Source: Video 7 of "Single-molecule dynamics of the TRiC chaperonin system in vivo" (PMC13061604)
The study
The authors use single-particle tracking in living human U-2 OS cells to follow individual molecules of the chaperonin TRiC, which helps proteins fold, and of its partner prefoldin, relative to ribosomes and to newly made proteins.

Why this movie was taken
It is a close-up of TRiC and ribosomes in the same small region of a cell. TRiC (magenta) carries a HaloTag on its subunit CCT4, labelled with the dye JF646; ribosomes (green) carry a SNAP-tag on the large-subunit protein L10A, labelled with TF-TMR. Labelling is sparse (about 3% of TRiC and a similar number of ribosomes), so most molecules of both kinds are unseen. No drug treatment is mentioned for this movie. The view is a single merged two-colour panel. The two channels were recorded simultaneously by TIRF microscopy, which sees less than 500 nm in depth, so a spot can vanish by leaving the focal plane. Exposure was 50 ms per frame; no clock is visible in the frames checked, and playback speed is not stated. Scale bar 500 nm according to the caption.

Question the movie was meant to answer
How do a single TRiC molecule and a labelled ribosome move relative to each other over time?

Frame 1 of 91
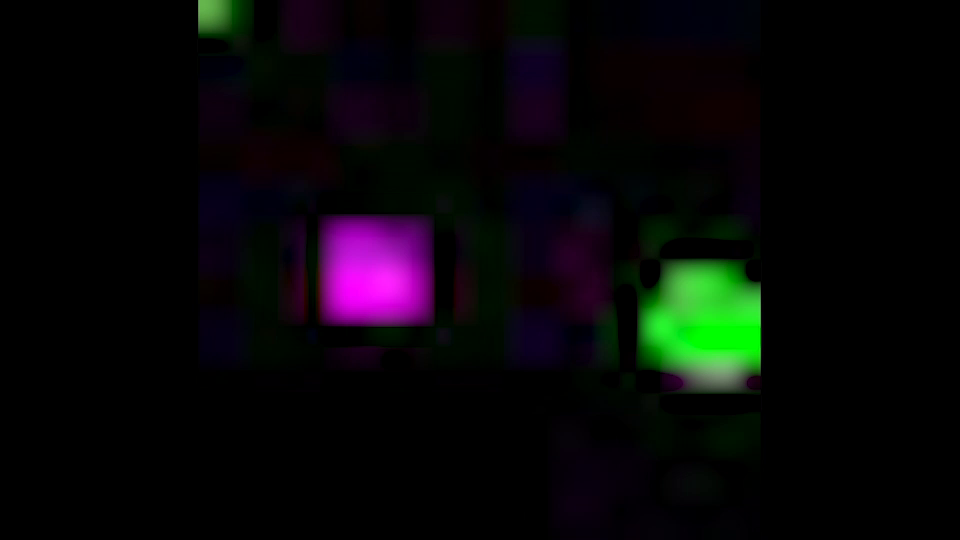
TRiC is a roughly 1 MDa chaperonin: two stacked rings of eight subunits enclose a chamber where proteins such as actin and tubulin fold as ATP hydrolysis drives the lid closed. It can receive clients after release from the ribosome, often through prefoldin, or engage nascent chains while they are still being translated. Biochemistry has established such co-translational contacts; the question here is how they play out in a living cell. A TRiC molecule searching the cytosol should diffuse quickly, whereas one holding a nascent chain should slow to the pace of the much heavier ribosome or polysome and travel with it.

At the start, a TRiC carrying labelled CCT4 lies well apart from the nearest L10A-labelled ribosome signal, with dark cytosol between them, so these two are not associated. Another ribosome signal is just visible at the far edge of the region. The compact TRiC spot suggests little movement during the 50 ms exposure, but one frame cannot establish its mobility. It could be free, or already bound to one of the many unlabelled ribosomes. The nearer ribosome signal is broader, perhaps from motion or more than one labelled ribosome. Both spots are blurred far beyond molecular size, so even overlap would show proximity, and only sustained joint movement would argue for binding.

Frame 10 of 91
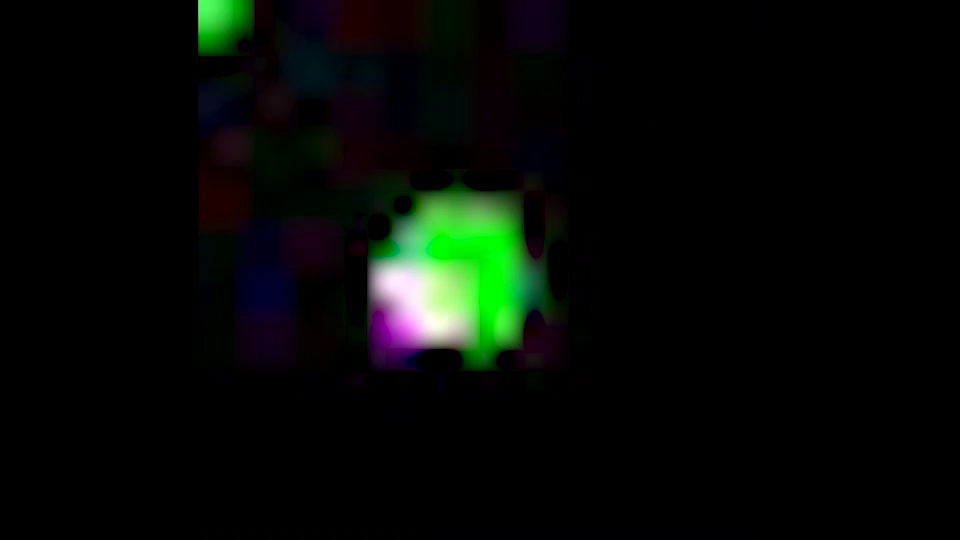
TRiC is behaving as a tethered or strongly hindered complex, and a labelled ribosome comes alongside it. The chaperonin holds nearly the same place through frame 9. Frames 2 and 7 repeat their predecessors, so this pause spans seven recorded images, about 0.3 s at 50 ms each. That is far too long for a freely diffusing 1 MDa particle to stay put and makes the free state considered earlier unlikely. Because TRiC was already slow before any labelled ribosome was near, it may be held by a nascent chain on an unlabelled ribosome, or by some other large structure.

The partner is probably not the ribosome seen across from it at first. A second L10A signal appears beside TRiC by frame 3 while the distant one is still visible; the distant one then hops along the region's edge and is gone by frame 6. The newcomer stays adjacent and edges closer, and at frame 10 TRiC shifts toward it so the signals overlap. This could be binding, two members of one polysome flexing together, or chance proximity; joint movement has yet to be shown.

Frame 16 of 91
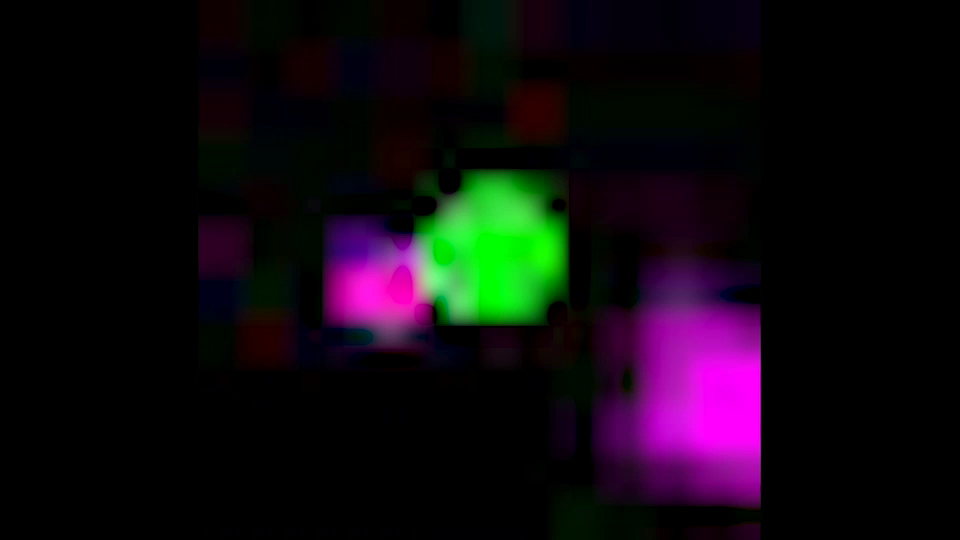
TRiC's overlap with the ribosome does not last: the ribosome barely moves, while the chaperonin signal nearly vanishes at frame 11 (12 repeats it), returns faintly beside it at 13, and flickers there through 16, when it lies slightly farther off. Returning to nearly the same spot suggests one tethered TRiC that dimmed through dye blinking or a brief excursion out of the illuminated depth, though a second molecule could have replaced it. Without clear shared displacement, this remains proximity rather than demonstrated binding.

More TRiC signals appear at the region's edge from frame 14, in different places from one frame to the next, and the one at 16 is broad. They probably include freely diffusing chaperonins searching for clients, a contrast with the persistent one beside the ribosome.

Another labelled ribosome stays at the far corner through frame 15. It lies where a corner signal was already visible at the start, not where the ribosome that disappeared had been, so it is probably a separate particle.

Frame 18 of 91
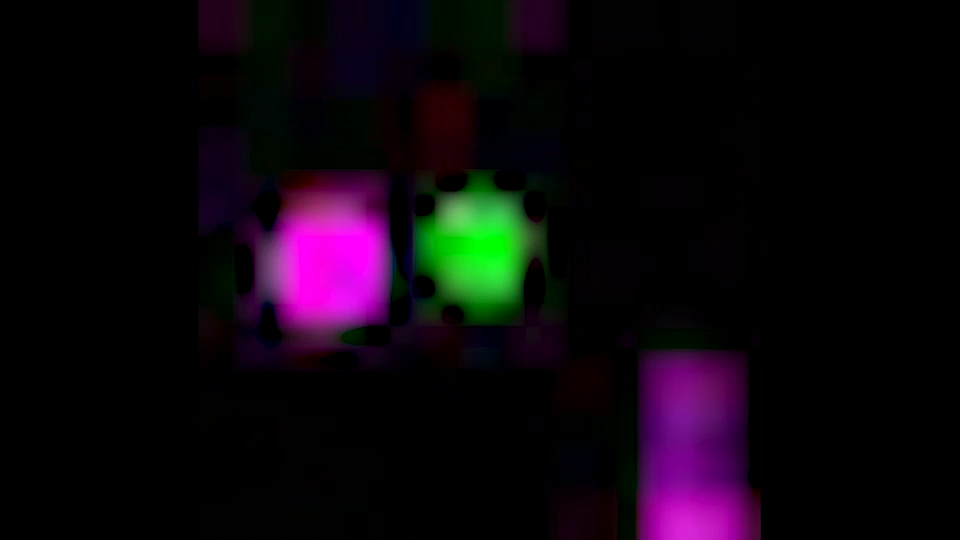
TRiC stays beside the ribosome but not on top of it. Its CCT4 signal is bright again at frame 18 and lies slightly farther from the ribosome, with a narrow dark gap where the two had touched. The recovery favours reversible dimming, by dye blinking or a short excursion in depth, over permanent bleaching, although replacement by a second TRiC remains possible. The ribosome stayed visible throughout, so if TRiC did leave the illuminated layer, it did so without its neighbour, which would argue against a tight bond.

Both signals sit a little to the same side of where they were, TRiC more than the ribosome, but one small step is too little to show joint travel. A loose link through a long nascent chain or a shared polysome would still fit.

The TRiC signal at the edge has shifted and become elongated, probably a mobile molecule smeared by its motion, or two neighbours. Frame 17 repeats frame 16, so this is effectively one recorded step.

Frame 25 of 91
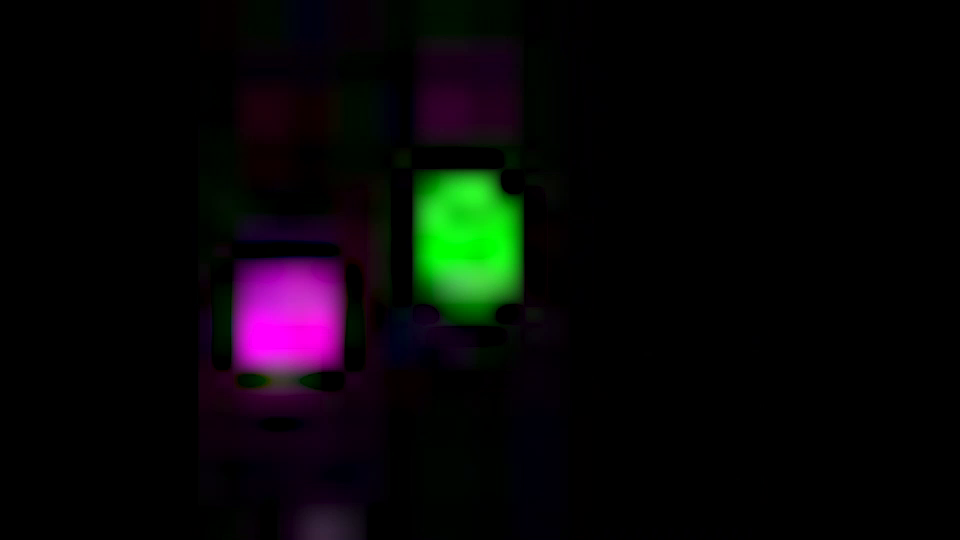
TRiC remains in the ribosome's neighbourhood, but the two move independently rather than as one unit. Their signals touch at frames 19 and 20, separate at 21, touch again at 23, then part at 24 and 25. In those last steps TRiC drifts away while the ribosome shifts little, slightly the opposite way at 24, so the centres end farther apart than at frame 18. These small back-and-forth steps fit hindered motion in crowded cytosol, or two members of one flexible polysome.

Tight binding to this ribosome looks less likely. A directly bound pair should lie within tens of nanometres, so the blurred spots would largely coincide; here they sit side by side, and their changing spacing is hard to blame on a fixed misalignment between channels. TRiC could instead be held by an unlabelled ribosome nearby.

The edge TRiC fades at 19 and is gone by 20, probably because it left the region or the illuminated layer, although bleaching is possible.

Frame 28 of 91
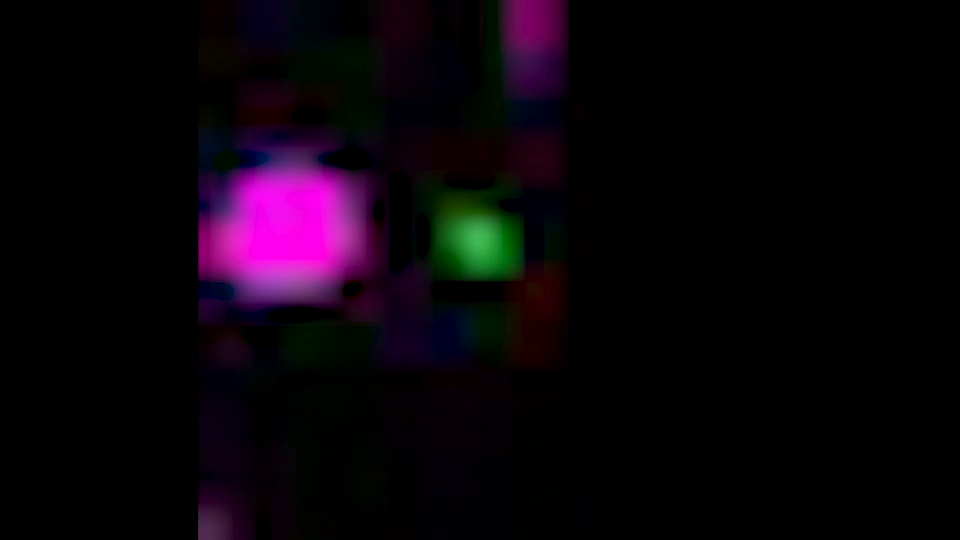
TRiC makes its largest step so far and the ribosome does not follow, which further weakens the case for a tight complex between them. At frame 26 the CCT4 signal lies nearly one spot-width from its position at 25, probably several hundred nanometres, reversing its earlier drift and coming level with the ribosome. It is still there at 28, the next recorded image, separated by a dark gap. One jump followed by little movement suggests a loosely tethered or intermittently confined chaperonin, although a second labelled TRiC could have replaced the first.

TRiC also looks brighter and broader from 26. It may have moved closer to the coverslip, or another TRiC may overlap it; because each TRiC carries two CCT4 subunits, a second dye recovering is also possible. The ribosome shrinks and dims at 28 while TRiC stays bright, which argues against a shared focus change. The L10A-labelled particle is probably moving deeper or losing dye signal, so its fading would not show that translation has ended.

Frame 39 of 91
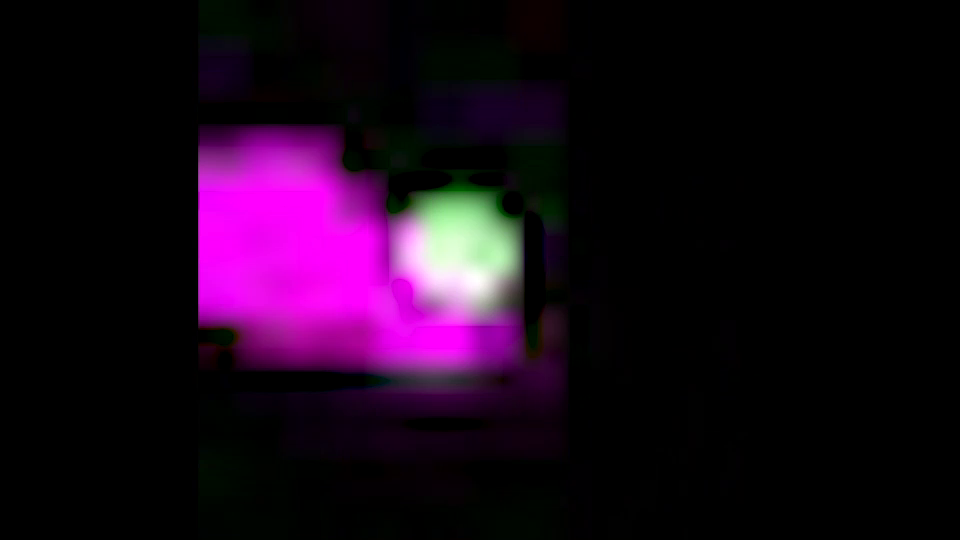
A second labelled TRiC now reaches the ribosome, and it makes a better binding candidate than the one followed so far. At frame 35 a faint, smeared CCT4 signal appears on the ribosome's opposite side, as expected of a moving molecule. At 36 (37 repeats it) a brighter signal overlaps one edge of the ribosome. At 38 CCT4 signal lies over much of the ribosome with a separate part beside it, and at 39 it covers most of it. The ribosome wobbles only slightly, so the chaperonin does most of the approaching. It may be sampling a nascent chain, but the overlap changes shape in each of these three recorded images, so a passing molecule or more than one TRiC could also produce it.

The original TRiC signal spreads toward the ribosome at 29 without covering it, is dim at 33, lies farther away from 34, then is so broad by 39 that it meets the newcomer's signal. Several TRiCs probably contribute, since others flicker at the edges at 29–34, so individual identities are now uncertain.

The ribosome's fading at 28 was temporary: L10A is bright again by 30, so permanent bleaching is excluded if this is the same particle.

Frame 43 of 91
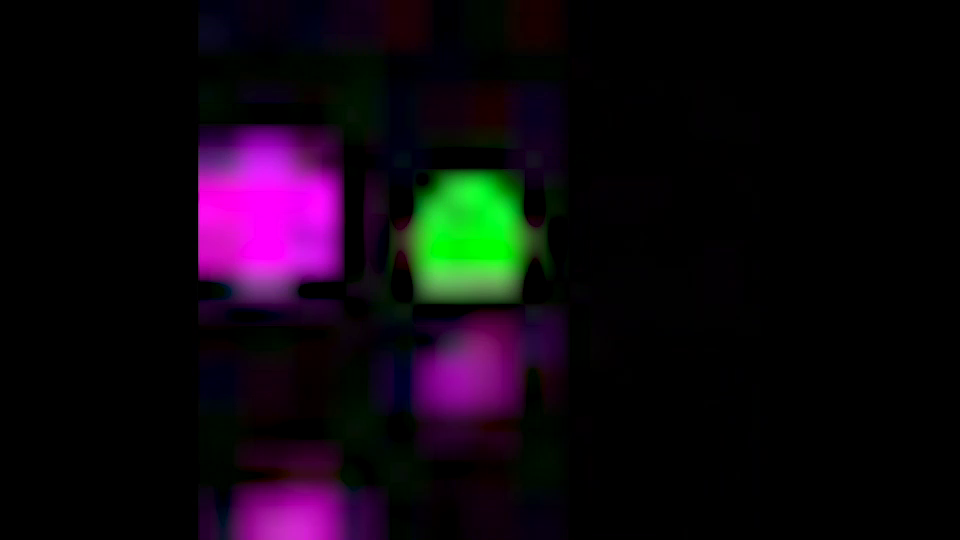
The second TRiC's encounter with the ribosome ends, and the chaperonin does the leaving. At frame 40 its CCT4 signal still covers most of the ribosome but is smeared well beyond it, suggesting movement during the exposure or more than one TRiC. By 41 it has slid off and only touches the ribosome's edge, and by 43 it is dimmer, with a dark gap between them. The ribosome hardly moves. Overlap therefore ran through four recorded images from 36 to 40, about 0.15 s. That is long for one freely diffusing chaperonin to remain within a single spot, so transient probing of a nascent chain or local crowding is plausible, but successive visitors could look the same and no shared travel supports binding. Frame 42 repeats 41, so the separation took two recorded steps.

TRiC does not vanish at once, so crowding or a loose tether may be holding it nearby. The dimming probably reflects movement deeper or dye loss.

The original TRiC signal contracts again and remains apart, suggesting its breadth at 39 came partly from overlapping or moving molecules. Another TRiC signal enters the region's edge at 41, away from the ribosome.

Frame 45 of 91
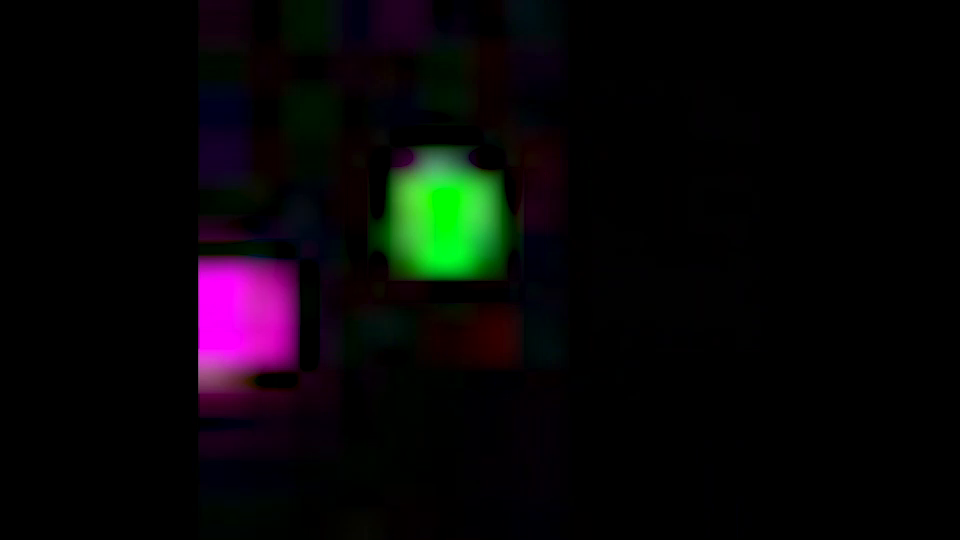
The two TRiCs near the ribosome part from it in different ways, leaving no chaperonin in contact with it. The second one is gone by frame 44, one step after dimming beside the ribosome. Fast diffusion, movement deeper or bleaching could explain this, so whether a tether had held it nearby stays open.

The original TRiC signal slides along the region's margin, extending in its new direction at 44 and compacting at 45 about one spot-width from where it was. The ribosome shifts only slightly, partly the opposite way, so their separation grows. This adds to the case that TRiC is not bound to this ribosome and is better described as intermittently confined than fixed. The broad signal at 44 could instead be two TRiCs, with one lost by 45.

The L10A signal persists, so the ribosome remains in the illuminated layer. TRiCs at the far edge appear and vanish between single frames, as expected of freely diffusing molecules.

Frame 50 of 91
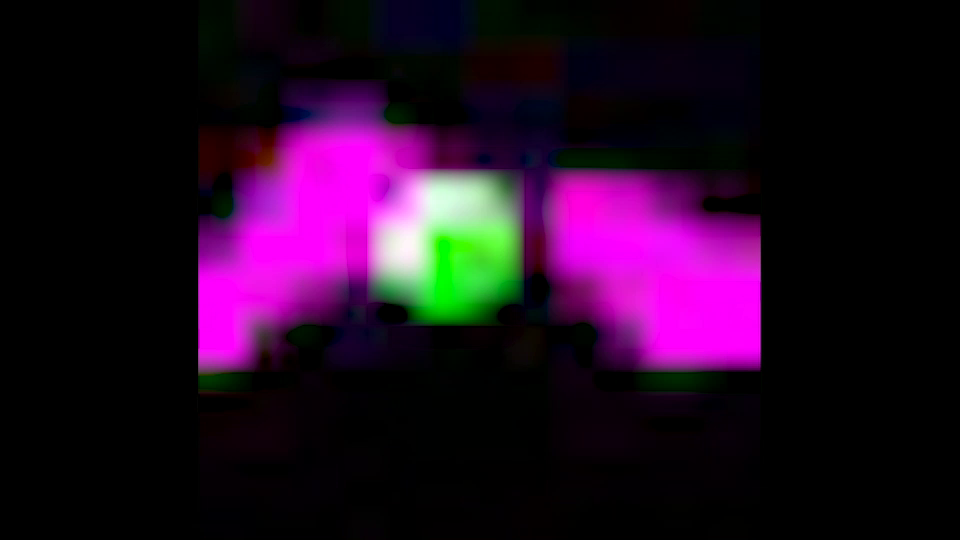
Mobile TRiCs now sweep into the ribosome's surroundings while the ribosome wobbles only slightly, so chaperonins again do most of the encountering. The ribosome is alone through frame 47, with the margin TRiC apart and a faint CCT4 signal at the far corner. At 48 a long, bright CCT4 signal stretches in from that side, and by 49 it runs along the ribosome's flank. At 50 it has shifted away, leaving a narrow gap, while another broad signal reaches from the margin TRiC to the opposite side and overlaps the ribosome's edge.

The elongation fits free diffusion: a 1 MDa particle could plausibly move hundreds of nanometres in 50 ms. Yet smearing one molecule should dilute its light, so these bright, extended signals probably include several TRiCs. The margin signal persists at 50, so the overlap may come from a newcomer rather than the original TRiC returning. One overlapping frame shows an encounter, not binding. Frame 47 repeats 46.

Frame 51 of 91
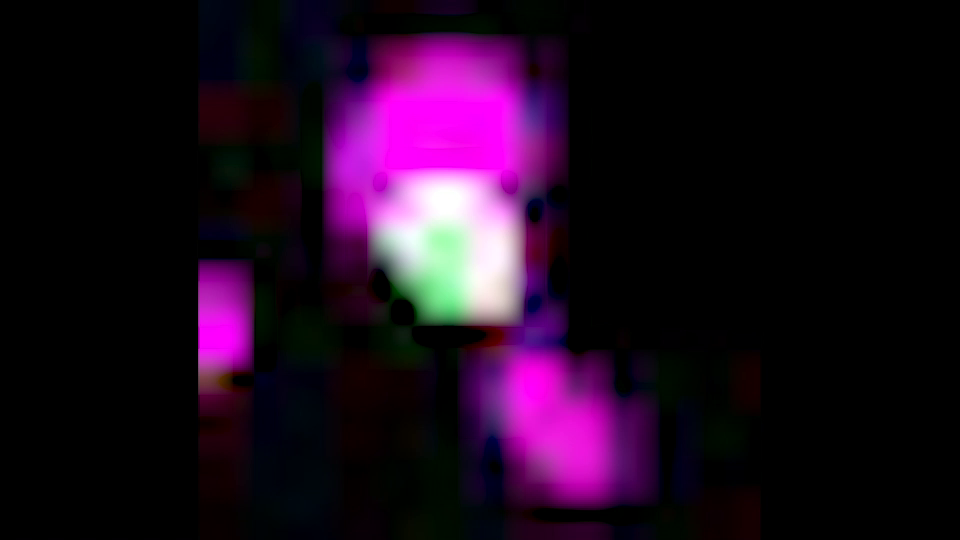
A mobile TRiC now overlaps most of the ribosome, covering more of it than at frame 50, but its brightest part still lies beside the ribosome rather than on its centre. The broad CCT4 signal seen at 50 has resolved into two: the margin TRiC, compact and close to where it was, and this signal, which has probably shifted along the ribosome's side. That supports the idea that a newcomer, not the original TRiC, made the contact.

The ribosome stays essentially in place, so the chaperonin again does the moving. Two successive overlapping frames could reflect a short probing of a nascent chain, but the changing offset fits a passing encounter at least as well.

The bright TRiC signal on the ribosome's opposite flank has gone, and a weaker, elongated one lies diagonally below the ribosome. This may be the same chaperonin after a step of a few hundred nanometres, or a replacement, since fast diffusion and several labelled TRiCs make identity uncertain.

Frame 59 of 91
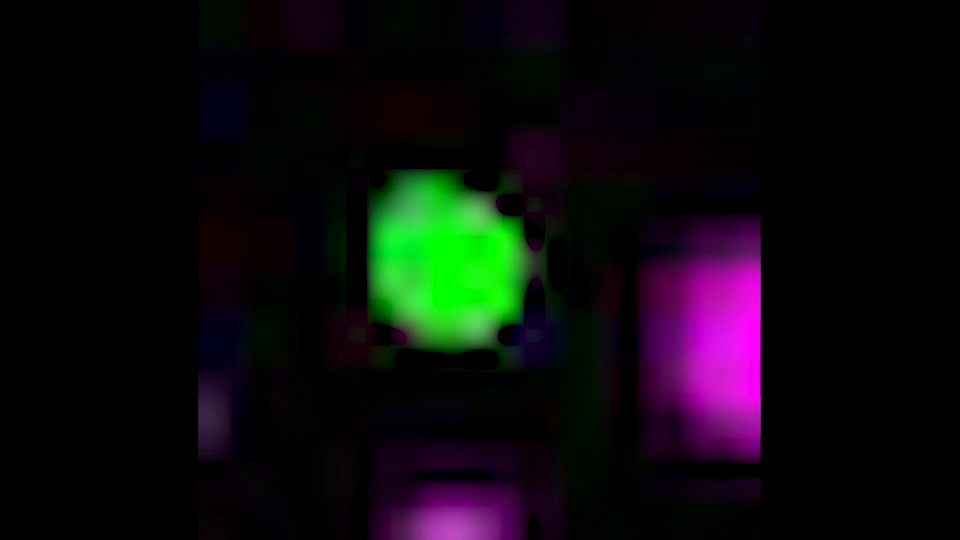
TRiC stays with this ribosome longer than in any earlier encounter, then its signal is lost while the ribosome remains. CCT4 signal touches only an edge at frame 53, covers most of the ribosome at 54 and part of it at 55. At 56, once the broad flanking signal has collapsed to a faint trace, a compact CCT4 signal lies over much of the ribosome and nearly coincides with it; by 58 it is gone. Together with frames 50 and 51, this makes six successive recorded images with some overlap, about 0.25 s. Brief engagement of a nascent chain is therefore a credible reading, strongest at 56. However, the overlap shifts from step to step and a bright TRiC signal presses against the flank at 54 and 55, so successive visitors could equally produce it. The ribosome barely moves, leaving shared travel untested.

TRiC may have dissociated, perhaps after a failed or completed interaction, but dye loss would also hide a chaperonin still bound. The margin TRiC dims, brightens and is missing at 58. New TRiCs at the edges at 59 stay clear.

The ribosome's L10A signal is much broader at 58–59 than at 43–49, so it may have risen toward the coverslip or been joined by a second labelled ribosome too close to resolve. Another labelled ribosome shows at the far edge at 55.

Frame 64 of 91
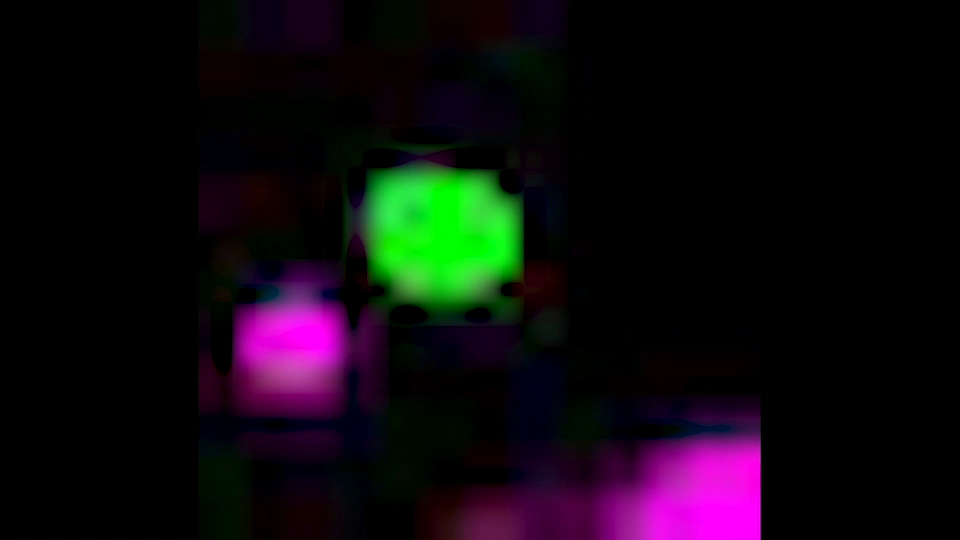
A TRiC again settles beside the ribosome without overlapping it, so slow or confined behaviour does not require visible contact with this labelled ribosome. At frame 60 a bright CCT4 signal sits at the region's edge, by 61 it has come closer by somewhat more than half a spot-width, and it then holds almost the same place through 64 with a narrow gap between them. Because frame 62 repeats 61, this pause rests on three recorded positions, about 0.1 s. It probably reflects tethering to an unlabelled ribosome or another large structure, or local crowding. It could be the earlier margin TRiC returning or a newcomer.

Other TRiCs behave differently. One lies about two spot-widths off the ribosome's opposite side at 60 and is gone from there by 61, when two bright signals appear elsewhere in the region, neither touching the ribosome; these rearrange by 63 and shift toward the corner by 64, as expected of mobile chaperonins.

No TRiC clearly re-engages the ribosome, which drifts only slightly. The association at 50–56 therefore did not visibly resume, though an unlabelled or bleached TRiC would go unseen.

